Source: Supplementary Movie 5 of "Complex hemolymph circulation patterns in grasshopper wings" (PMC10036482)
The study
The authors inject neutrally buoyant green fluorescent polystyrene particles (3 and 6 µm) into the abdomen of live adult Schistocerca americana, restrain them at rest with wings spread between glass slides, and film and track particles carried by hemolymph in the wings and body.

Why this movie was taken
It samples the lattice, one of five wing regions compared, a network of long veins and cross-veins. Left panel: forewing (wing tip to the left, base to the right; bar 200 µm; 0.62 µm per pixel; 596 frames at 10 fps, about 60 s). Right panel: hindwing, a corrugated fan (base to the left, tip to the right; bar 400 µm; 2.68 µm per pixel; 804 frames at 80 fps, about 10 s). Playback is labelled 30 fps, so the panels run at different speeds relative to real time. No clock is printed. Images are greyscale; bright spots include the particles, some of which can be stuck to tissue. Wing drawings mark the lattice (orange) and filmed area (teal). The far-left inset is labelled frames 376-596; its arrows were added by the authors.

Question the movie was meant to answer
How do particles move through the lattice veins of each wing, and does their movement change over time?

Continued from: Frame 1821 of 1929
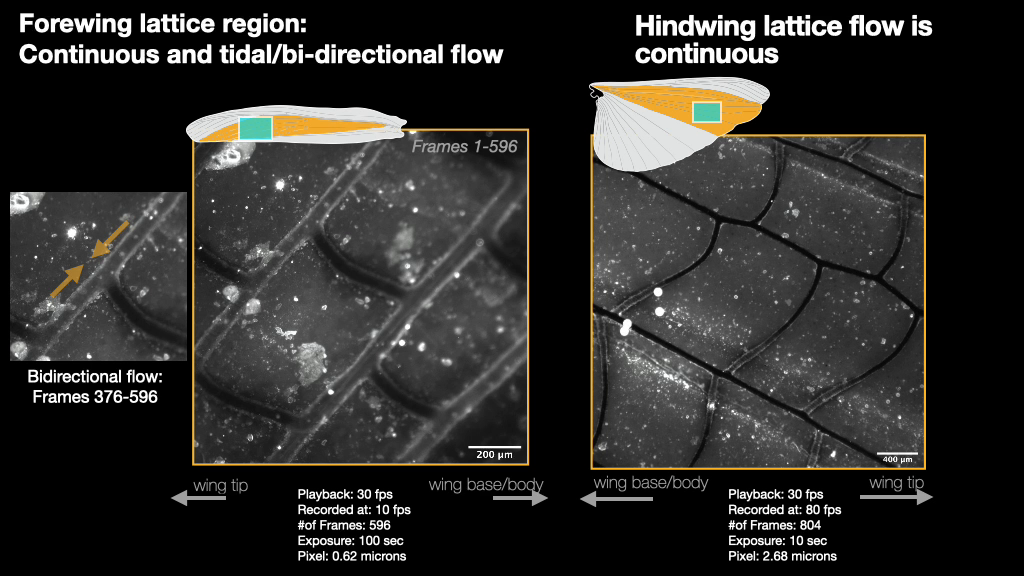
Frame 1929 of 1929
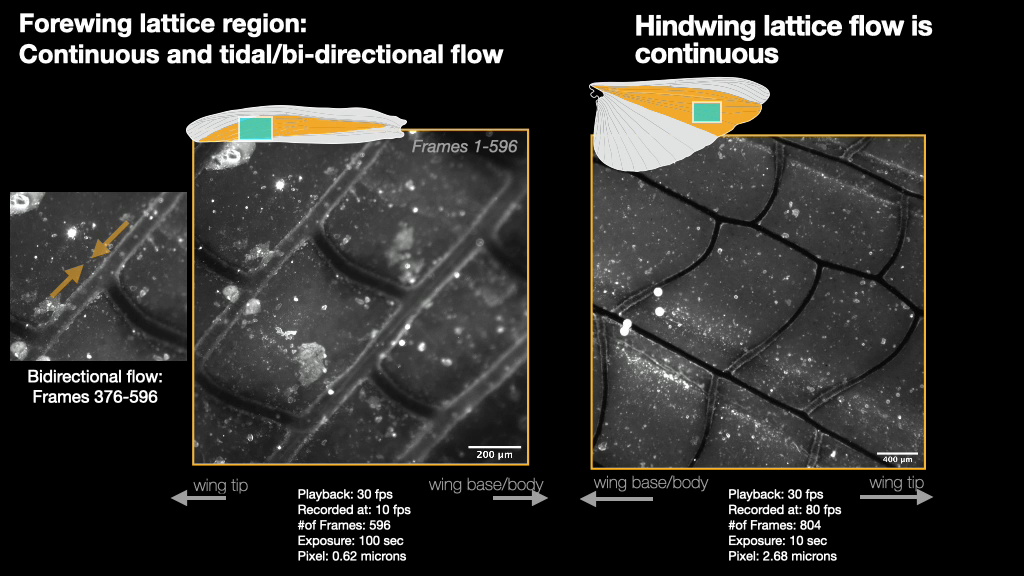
Hemolymph keeps draining through the hindwing's lower cross-vein toward the trailing side. The tracer particle or clump there moves roughly another 0.6 mm without turning back, at about 0.4 mm/s on the frame-for-frame timing, and gains speed as it nears the edge of the imaged patch. The upper particle fades where its cross-vein joins the next long vein. Both follow their first-pass courses, so this is the same few seconds of flow ending mid-replay.

In the hindwing, these few particles support one-way transport across the mesh with local changes in speed, probably driven by a maintained pressure difference between long veins. A recording of only 10 s, about the length of one forewing tidal swing, cannot show whether that flow would reverse over longer cycles.

Both forewing views are now held images, so their stillness says nothing about hemolymph. The forewing evidence is what has already played: a steady drain through the cross-veins, then a tide in the first long vein.

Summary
The grasshopper's wing veins form a living network of stiff tubes. Pressure differences, probably set up by thoracic and abdominal pumps, move hemolymph through it, and cross-veins connect neighbouring long veins. In adult wings generally, thoracic wing hearts draw hemolymph out, and flow can be circuitous or tidal (PMC10113369).

In the hindwing, two tracer particles or clumps travelled from the leading-edge side toward the trailing side. One crossed an upper cross-vein, moved faintly along a dark long vein toward the body, then crossed the next cross-vein to the following long vein by frame 665. The other crossed a lower cross-vein. Typical speed was 0.3 to 0.5 mm/s and neither reversed. The 10 s recording played from about frame 65 and was replayed from 865 and 1669.

The forewing panel played only from about frame 925 to 1521. At first, tracer converged from tip and base on a junction in the first long vein, drained through a cross-vein, then went baseward along the middle long vein. A whole-wing jolt at frames 1085 to 1089 did not interrupt this. Near frame 1317 flow on the base side of the first vein reversed toward the body, near 1390 toward the tip, and near 1480 toward the body again. The inset replayed this from about frame 1581.

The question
The movie largely answers this. In the forewing lattice, particles first drain steadily through cross-veins (frames 925 to 1210), at roughly 20 µm/s from the base side and 150 to 200 µm/s from the tip side and through the outlet. Movement then changes: one long vein becomes tidal (frames 1317 to 1521), turning every 7 to 9 s at the labelled 10 fps. The printed 100 s duration would make these speeds lower and times longer. The middle long vein stayed baseward throughout.

In the hindwing lattice, particles move one way along a staggered route toward the trailing edge and body, with changing speed but no reversal (frames 65 to 665, then replays). About 10 s and two particles cannot show whether that direction lasts.

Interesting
One forewing long vein oscillated while its neighbour kept draining baseward (frames 1317 to 1400). In the trailing-most vein, particles left one junction tipward at frames 925 to 957 but baseward from 1013. Confidence in these directions is high; their cause is unknown. Junctions may act as balance points where small pressure changes redirect flow. The heart of this species compresses about once a second (PMC2672055), too fast for the tide, so slower pumping, breathing or tracheal volume changes are candidates. Recording heartbeat, abdominal pumping and tracheae with many tracers would test this.

The two hindwing particles first sped up together, then changed speed differently (frames 961 to 1081). Local resistance or particle depth may modulate a shared drive. Confidence is low with only two.

Large bright bodies sit fixed on the hindwing membrane and at a long-vein junction throughout. They appear much wider than a 6 µm particle, although glare may enlarge them. They could be tracer clumps, perhaps gathered by hemocytes, or surface material. I am confident they stay fixed, not what they are. Imaging before injection, optical sectioning and hemocyte staining would test this.

The forewing jolt came about 16 s into its recording, so it was not a restart. A muscle twitch or mount disturbance could cause it. It preceded the first tidal reversal by about 23 s, so a link is unlikely but untested; simultaneous muscle recording would tell.

